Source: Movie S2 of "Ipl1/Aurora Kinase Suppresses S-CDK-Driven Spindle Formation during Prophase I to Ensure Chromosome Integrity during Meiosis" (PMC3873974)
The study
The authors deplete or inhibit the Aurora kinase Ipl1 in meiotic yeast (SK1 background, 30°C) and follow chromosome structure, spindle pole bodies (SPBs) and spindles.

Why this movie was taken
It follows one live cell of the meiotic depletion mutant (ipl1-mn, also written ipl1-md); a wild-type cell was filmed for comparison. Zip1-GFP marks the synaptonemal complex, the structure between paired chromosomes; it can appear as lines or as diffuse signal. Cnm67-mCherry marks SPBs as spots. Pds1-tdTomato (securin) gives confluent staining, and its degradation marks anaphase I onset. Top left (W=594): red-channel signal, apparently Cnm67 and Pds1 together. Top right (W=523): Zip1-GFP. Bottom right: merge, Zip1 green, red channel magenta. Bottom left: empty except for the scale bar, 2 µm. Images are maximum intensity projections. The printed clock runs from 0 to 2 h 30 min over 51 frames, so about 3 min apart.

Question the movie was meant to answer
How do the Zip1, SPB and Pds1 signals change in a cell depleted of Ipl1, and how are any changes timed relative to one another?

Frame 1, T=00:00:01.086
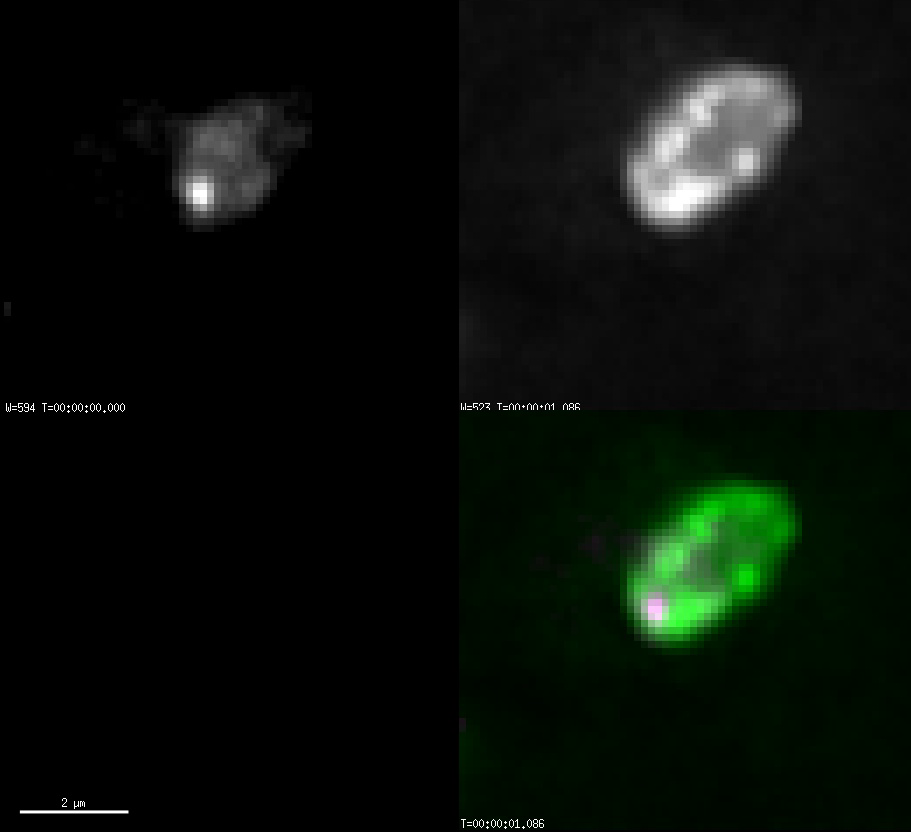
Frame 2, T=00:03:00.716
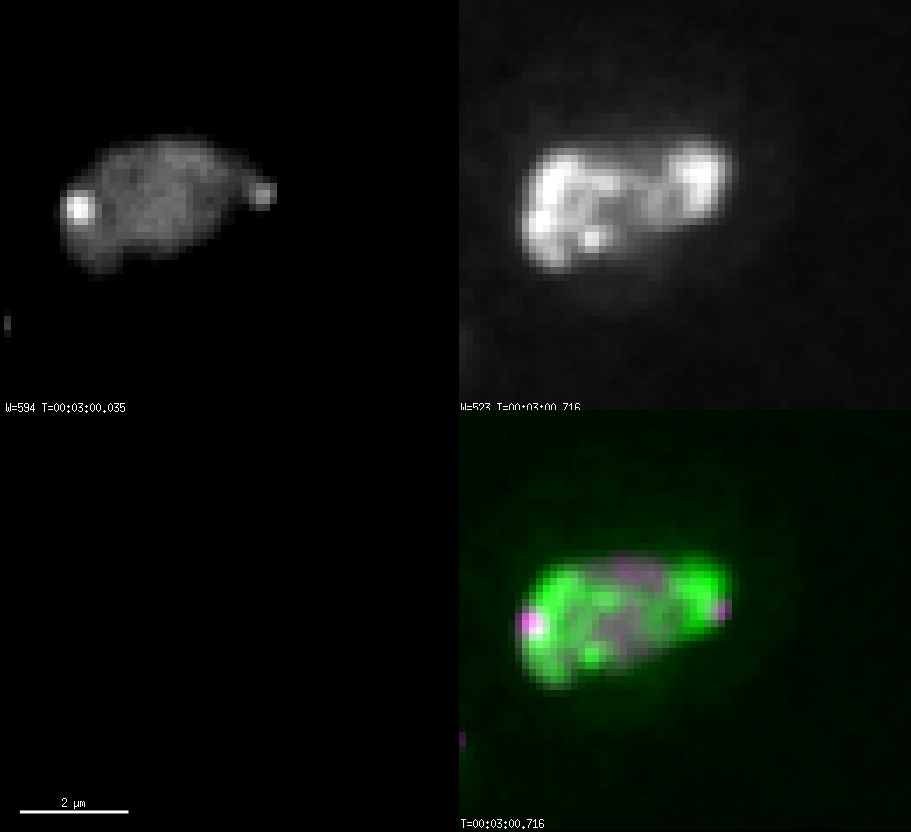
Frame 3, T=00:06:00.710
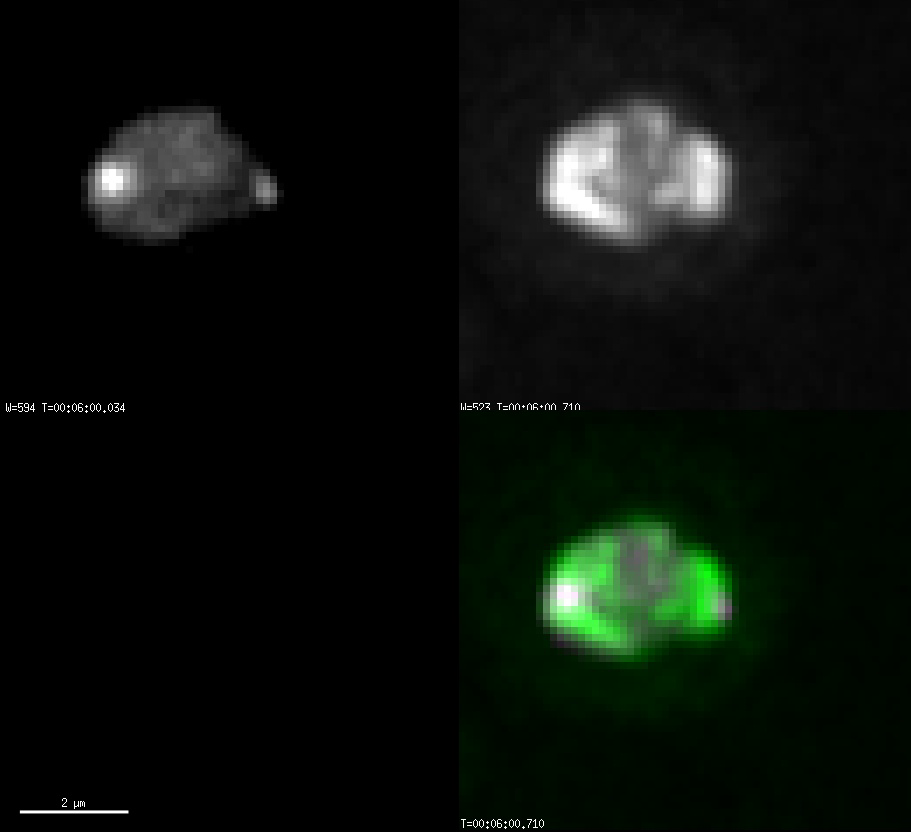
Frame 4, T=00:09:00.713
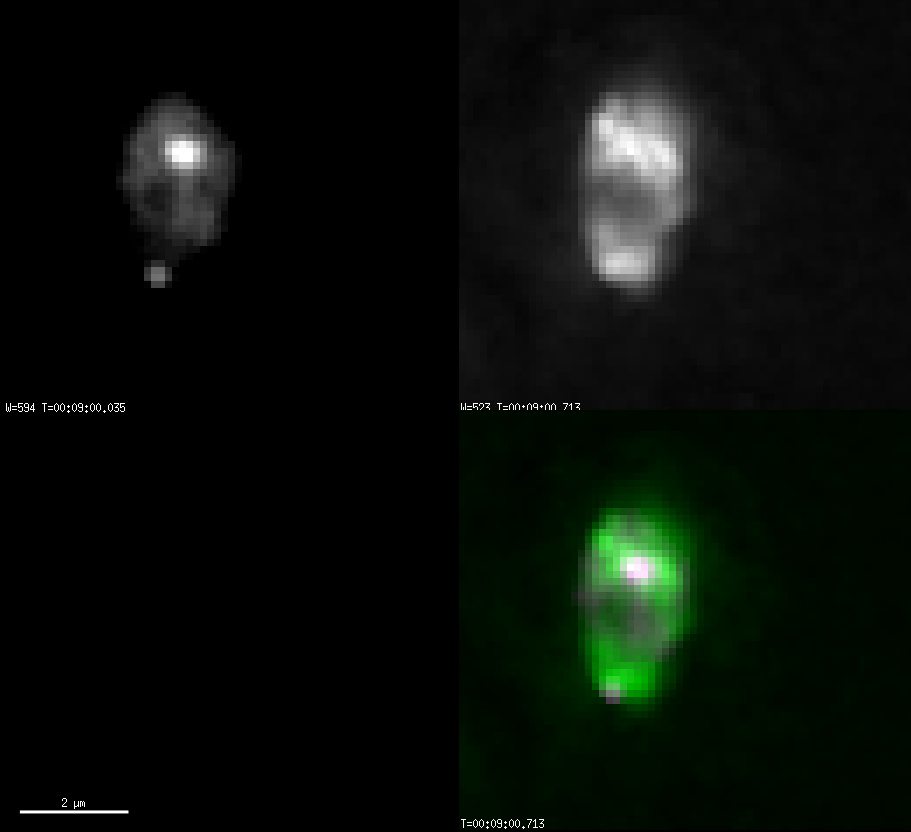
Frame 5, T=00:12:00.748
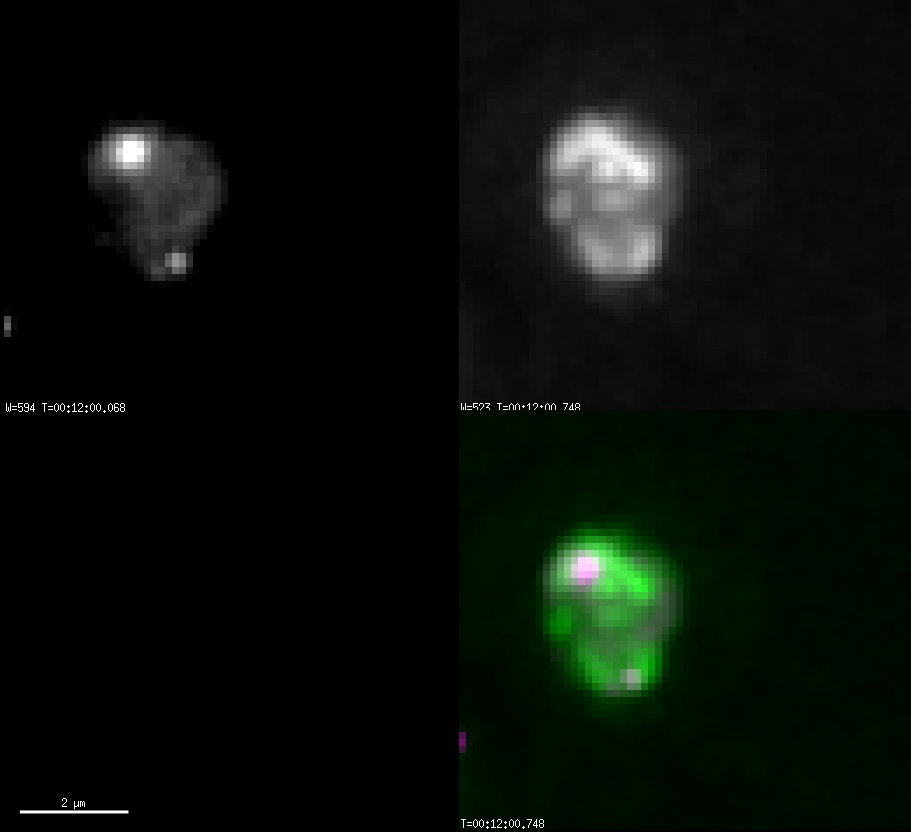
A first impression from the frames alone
True SPB separation may fall between 12 and 15 min, and the dim spot at 3-12 min may be the small extra focus. Frames: at 0 min there is one bright spot. At 3-12 min there is one large bright spot plus a much dimmer one at the opposite nuclear tip. From 15 min two compact spots of nearly equal brightness are present, and the originally bright one looks smaller. The bright spot did not dim when the second appeared at 3 min. The dim spot resembles the small focus seen later (33-144 min) in being weak and sitting at a nuclear tip. Inference: the bright spot could hold both unseparated SPBs until 12 min and split into two equal SPBs by 15 min, with the dim spot being the extra body. Zip1 was still in tracts at 15-24 min, so the reversed order would stand, but the lag would shorten by about 12 min. The competing reading is that the dim spot is the partner SPB out of focus, since an SPB also dims at 27 min.

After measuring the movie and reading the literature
Dim early spot: second pole or extra body?
In one yeast cell lacking the Ipl1 kinase, a faint spot opposite the bright spindle pole in the first minutes is more likely the second pole seen weakly than an extra body, but the projected, clipped movie cannot decide between them.

When did the two spindle pole bodies (SPBs) part in this single Ipl1-depleted cell? The first reader suspected that a dim spot opposite the bright SPB at 3-12 min is an extra body, with true separation at 12-15 min.

The test that would decide, 3D photometry of raw stacks, cannot be run: the movie is a clipped projection. Two brightness tests went against the second-SPB reading, so I state them first. At 9 and 12 min the dim spot has 0.21-0.22 of the bright spot's flux, lower than in 21 of 21 later pairs here and 22 of 22 wild-type pairs. The bright spot is also unusually strong in 4 of 4 early frames, against 3 of 16 single-spot measurements from 15 to 36 min, and wider.

What is seen: from 3 to 12 min a bright spot (F198-244) and a compact dim one (F48-78) lie 2.2-3.4 µm apart; from 15 min two similar spots lie 2.7 µm apart. The second spot's 2.8-fold rise is rare: 1 of 40 later steps is as large as 2.75-fold.

Still, I favour the second SPB, at about 60%. By amplitude the dim spot (A128-143) exceeds the faint third focus in all 5 frames where that was found (A45-88). Amplitude ratios this low occur in 5 of 22 wild-type pairs, though in 0 of 21 later pairs here. An established SPB in this cell fades from peak 236 to 15 in 6 min, once, and when half-faded it resembles the dim spot. In the one wild-type separation, flux nearly halves and the gap widens from 1.4 to 2.7 µm over about 30 min; here the bright spot fell only to 0.7.

The extra-body reading keeps about 28%. The search finds a compact third focus in 0 of 4 frames before 15 min but 4 of 11 from 15 to 45 min, and T-shaped tubulin in Fig. 2A fits extra poles in this mutant. Why the spot is dim is untested; stack edge and clipping are guesses. Separation between 0 and 3 min is also unproved, because the 0 min frame is poor.

The paper's Fig. 1B shows the 3 min frame over a schematic labelled 'Separated SPBs & Zip1 filaments', so the authors took the dim spot as an SPB. Zip1 is still structured at 15-24 min, so the order of events in this cell stands either way; about 12 min of lag is in doubt. What is new is that doubt, in one cell.

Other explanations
R1 (about 28%), the first reader's: the bright spot holds both SPBs until 12 min and the dim spot is an extra body. For: strong, wide bright spot in 4 of 4 frames; flux ratio at 9-12 min like that of the third focus at 18, 33 and 39 min (0.21-0.26 of its upper SPB); the search finds a compact third focus in 0 of 4 frames before 15 min and 4 of 11 after, as if the dim spot became it; three-body flux balances (244 to 308, 50 to 35); Fig. 2A shows T-shaped tubulin in ipl1-mn spreads, as extra poles could give. Against: the dim spot has about twice the third focus's amplitude; the bright spot falls to 0.7, while wild type nearly halves (F196-258 to about 103-118, 1 event); it needs a 2.7 µm separation within 3 min, while that wild-type pair starts at about 1.4 µm at 39 min and reaches 2.7 µm at 69 min. Speed is weak evidence, because ipl1-md spindles lengthen fast.
R2 (about 8%): a truly smaller partner SPB that grows later; 2.8-fold in 3 min is fast.
R3 (about 4%): Pds1 clump or noise; the spot is compact and present in 4 of 4 frames.

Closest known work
PMC3873974 (source, opened): the nearest known paper. Same cell, shown as separated SPBs at the movie's 3 min frame; it also reports precocious SPB separation, dynamic spindles and multipolar spindles. It does not ask whether the dim spot is an extra body. Left as new: only that doubt, in 1 cell, plus the brightness measurements. Its refs 23 and 24 (multipolar spindles and SPB cohesion after Ipl1 depletion) were not found in my searches and not opened.
PMC4564689 (opened, passages): Cnm67 in the satellite beside the mother SPB in mitotic cells; unequal foci, but adjacent rather than at opposite tips.
PMC7470843, PMC11407341, PMC9939684: search listing only.

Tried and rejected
Flux conservation as the deciding test: both accounts balance. Ellipticity of the bright spot: 1.13-1.20, within the range of later single SPBs (to 1.25) and wild type (to 1.29). Spot width as a defocus test: clipped black level narrows weak spots. 0 min as unseparated baseline: poor frame. The third focus at 15 min is a broad Pds1 patch. The merge panel is clipped too. Wild-type frames 13 and 18 fit badly and frames 14 and 17 are uneven, so halving rests on frames 15-16. A few wild-type 'pairs' in a check may be misassigned (for example frame 33). My earlier wording that the 2.8-fold rise is 'not special' was withdrawn after counting steps.

